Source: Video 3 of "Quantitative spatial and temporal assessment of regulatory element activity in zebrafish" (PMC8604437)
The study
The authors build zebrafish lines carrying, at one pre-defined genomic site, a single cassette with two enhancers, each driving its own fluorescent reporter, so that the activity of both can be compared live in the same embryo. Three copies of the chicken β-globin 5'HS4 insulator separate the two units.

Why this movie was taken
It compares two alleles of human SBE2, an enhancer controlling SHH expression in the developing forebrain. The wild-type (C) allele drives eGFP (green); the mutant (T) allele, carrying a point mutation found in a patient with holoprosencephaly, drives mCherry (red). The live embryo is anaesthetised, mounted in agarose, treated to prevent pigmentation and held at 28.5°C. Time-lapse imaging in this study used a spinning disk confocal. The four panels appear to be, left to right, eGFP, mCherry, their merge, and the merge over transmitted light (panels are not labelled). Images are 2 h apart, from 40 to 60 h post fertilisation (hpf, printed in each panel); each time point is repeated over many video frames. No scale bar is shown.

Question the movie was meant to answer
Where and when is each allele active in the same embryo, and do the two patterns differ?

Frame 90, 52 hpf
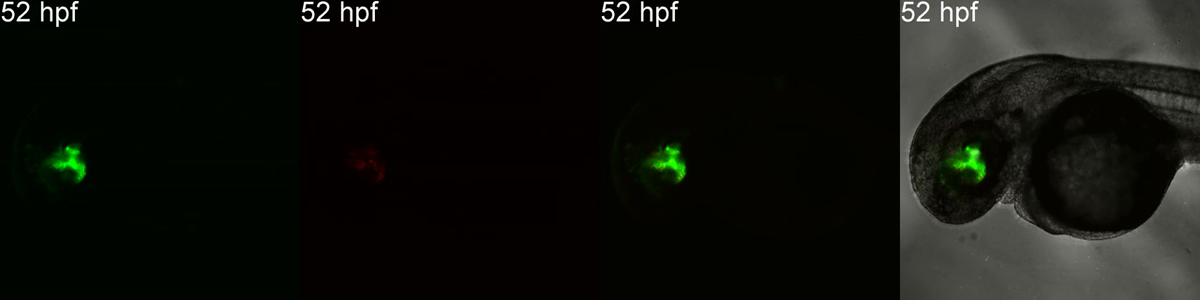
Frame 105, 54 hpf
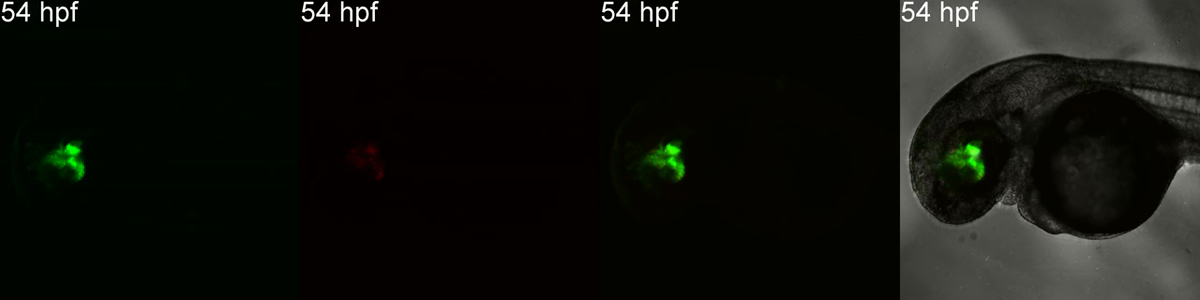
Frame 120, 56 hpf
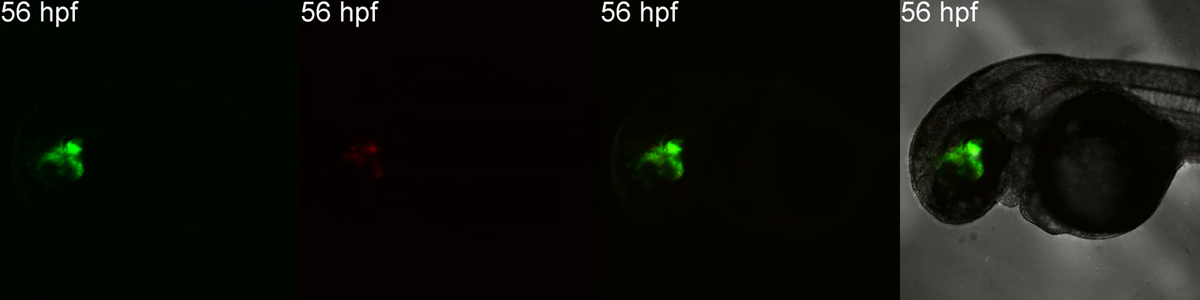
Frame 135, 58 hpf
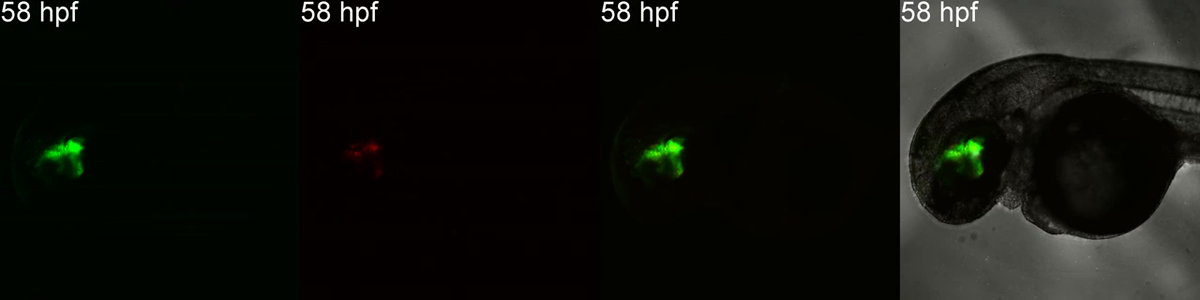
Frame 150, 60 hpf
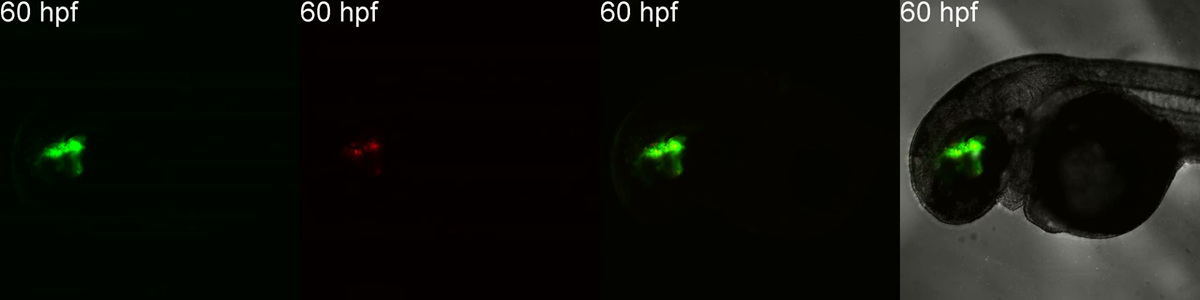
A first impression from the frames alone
Both alleles' signals move together into a new rostral-dorsal bar while the caudal limb fades. From 52 hpf eGFP and mCherry both gain in the dorsal cluster, then in the rostral arm, and fall in the old junction and caudal limb. Uniform bleaching or a global shutdown cannot give a local gain in both. The topology also changes: at 50-52 hpf the rostral arm joins the dorsal arm at a mid-level junction, but by 58-60 hpf a band joins the dorsal cluster directly. The late bar may therefore be different cells from the early arm, either newly active or newly brought into view. Regional change in shared activators would act on both alleles, but head tilt, focus change and shading by the eye would do so too.

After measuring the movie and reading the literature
Glowing forebrain domain shifts and re-brightens behind darkening eye
In one embryo, between 52 and 60 hours, the green and red signals of two enhancer copies shift together from the lower rear to the upper front of the forebrain patch; the front end of this "new" bar is an older band that slid upward, and the movie cannot tell whether its brightening comes from enhancer activity or from how light passes the moving head and darkening eye.

This is one embryo and eleven images; its cause cannot be tested without z-stacks, nuclear tracking or nascent RNA.

The first reader saw both reporters gain in a rostral-dorsal bar and fall in the old junction and caudal limb. The pixels bear this out. From 52 to 60 hpf the bar and the dorsal cluster brighten, while the caudal limb loses about 80% of its eGFP and 70% of its mCherry. Column integrals, blind to dorsoventral sliding, rise in both colours in four of four rostral strips. Bleaching or global shutdown cannot do that.

The claim that the bar is a new structure survives only in part. At the rostral end, sliding of one band beats a cross-fade of two fixed bands in 12 of 12 tests; synthetic examples of both were told apart. Nearer the centre and in the caudal limb the result is mixed: over all strips, sliding wins 11 of 18 eGFP and 16 of 18 mCherry tests, and two peaks co-exist at 54 hpf. The dorsal cluster is an older band, resolved in mCherry from 44 hpf, that slides dorsally and overtakes its neighbour. So the change joins an old moving band to a genuine central cross-fade.

Around this, the lens stays fixed while surrounding tissue turns clockwise in all five sectors. Transmitted light through the eye falls thirteenfold despite PTU. The bar appears in the quadrant that stays lightest longest. Caudal eGFP falls with an apparent half-life of about 6 h, short for a stable protein, which suggests an optical or geometric part to the loss.

Several results go against a purely optical and mechanical reading. Most rotation is over by 50 hpf, total mCherry rises 1.6-fold after 52 hpf, and absorption by a darkening eye cannot brighten anything. A better light path or depth could; so could renewed expression. I favour the first at about 0.65 and shared activation at about 0.25.

The paper does not describe the redistribution. Figure 5 shows caudal hypothalamic signal persisting at 72 hpf in both alleles. Video 2 shows decline without local gain (0 of 1), though with another enhancer and view. Bending and anisotropic growth of this hypothalamic region over 30-55 hpf, with a new shh+ domain, is published; that the reporter follows it is inference. The practical value is a caution: fixed-region lateral intensities in this movie should not be read as enhancer activity.

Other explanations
1. Shared regional activation of both alleles rostro-dorsally, as main cause or major contributor: about 0.25. For: both colours gain in 4 of 4 rostral strips; whole-field mCherry rises 1.6x; R/G in the tracked ridge is steady at 0.18-0.21 over 50-60 h; a rostral shh+ hypothalamic domain emerges by 55 hpf. Against: one optical factor would scale both colours alike; no gain in Video 2; bands pre-exist.

2. Pure optics with static tissue: about 0.05. For: the eye darkens; the dorsal cluster lies by the lens spot at 50-56 h. Against: sliding in 12 of 12 rostral tests; the bar lies 20-25 px from the lens spot.

3. Rigid rotation or tilt as sole cause: about 0.03. About 20 deg about the lens would move the centroid only about 3 px dorsally (my geometry) against 22; lens and head outline stay put. Roll in depth is not excluded: a second dark eye-like mass shows ventro-rostrally from about 50 h.

4. Bleaching, global shutdown, stage drift, display change: about 0.02. Against: local gains, fixed debris, steady background.

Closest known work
NEAREST: PMC4958342 (opened in part). Fixed zebrafish embryos: the tuberal/anterior hypothalamus bends relative to the body axis and grows anisotropically over 30-55 hpf, and a shh+ rx3-negative anterior-recess domain, 1.5-fold longer, is present by 55 hpf. Same: reorientation and rostral extension of a shh domain in this region. Left as new: a live view, in one embryo, of SBE2 reporter sliding and both alleles' rostral brightening at 52-60 h; its cause is untested.

PMC5390081 (opened in part): shha domain abuts the optic recess and changes little from 24 to 48 hpf; ends before this window.

PMC4452300 (opened in part): same human SBE2 alleles, dual colour; mutant lost from RH, kept in CH; snapshots only in the passages read.

PMC4933947 (abstract only): optical access to pigmented eyes is limited in larvae.

PMC8047142 (abstract only): SBE2 deletion in mouse.

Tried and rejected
Stage drift and whole-field refocus: debris stable. Spliced frames: only regular 2 h steps. Window phase correlation of the head gave mixed values; replaced by polar rotation with controls. Fluorescence sharpness (red 0.37-0.40 throughout) gave no sign of focus change but had no positive control, so it is inconclusive. Lens window for the rostral arm: the arm is 20-25 px away. Green bleed-through as sole source of red: unlikely, R/G differs between regions. Pure sliding of the whole domain: rejected, fails at centre and caudal limb in eGFP. Rostral-dot positions after 50 h: unreliable, peak near background. R/G rise in the dorsal cluster (0.12 to 0.41): inflated by eGFP clipping, not an allele ratio. Whether local shading predicts local change could not be tested: fluorescence contaminates the transmitted panel under the signal.

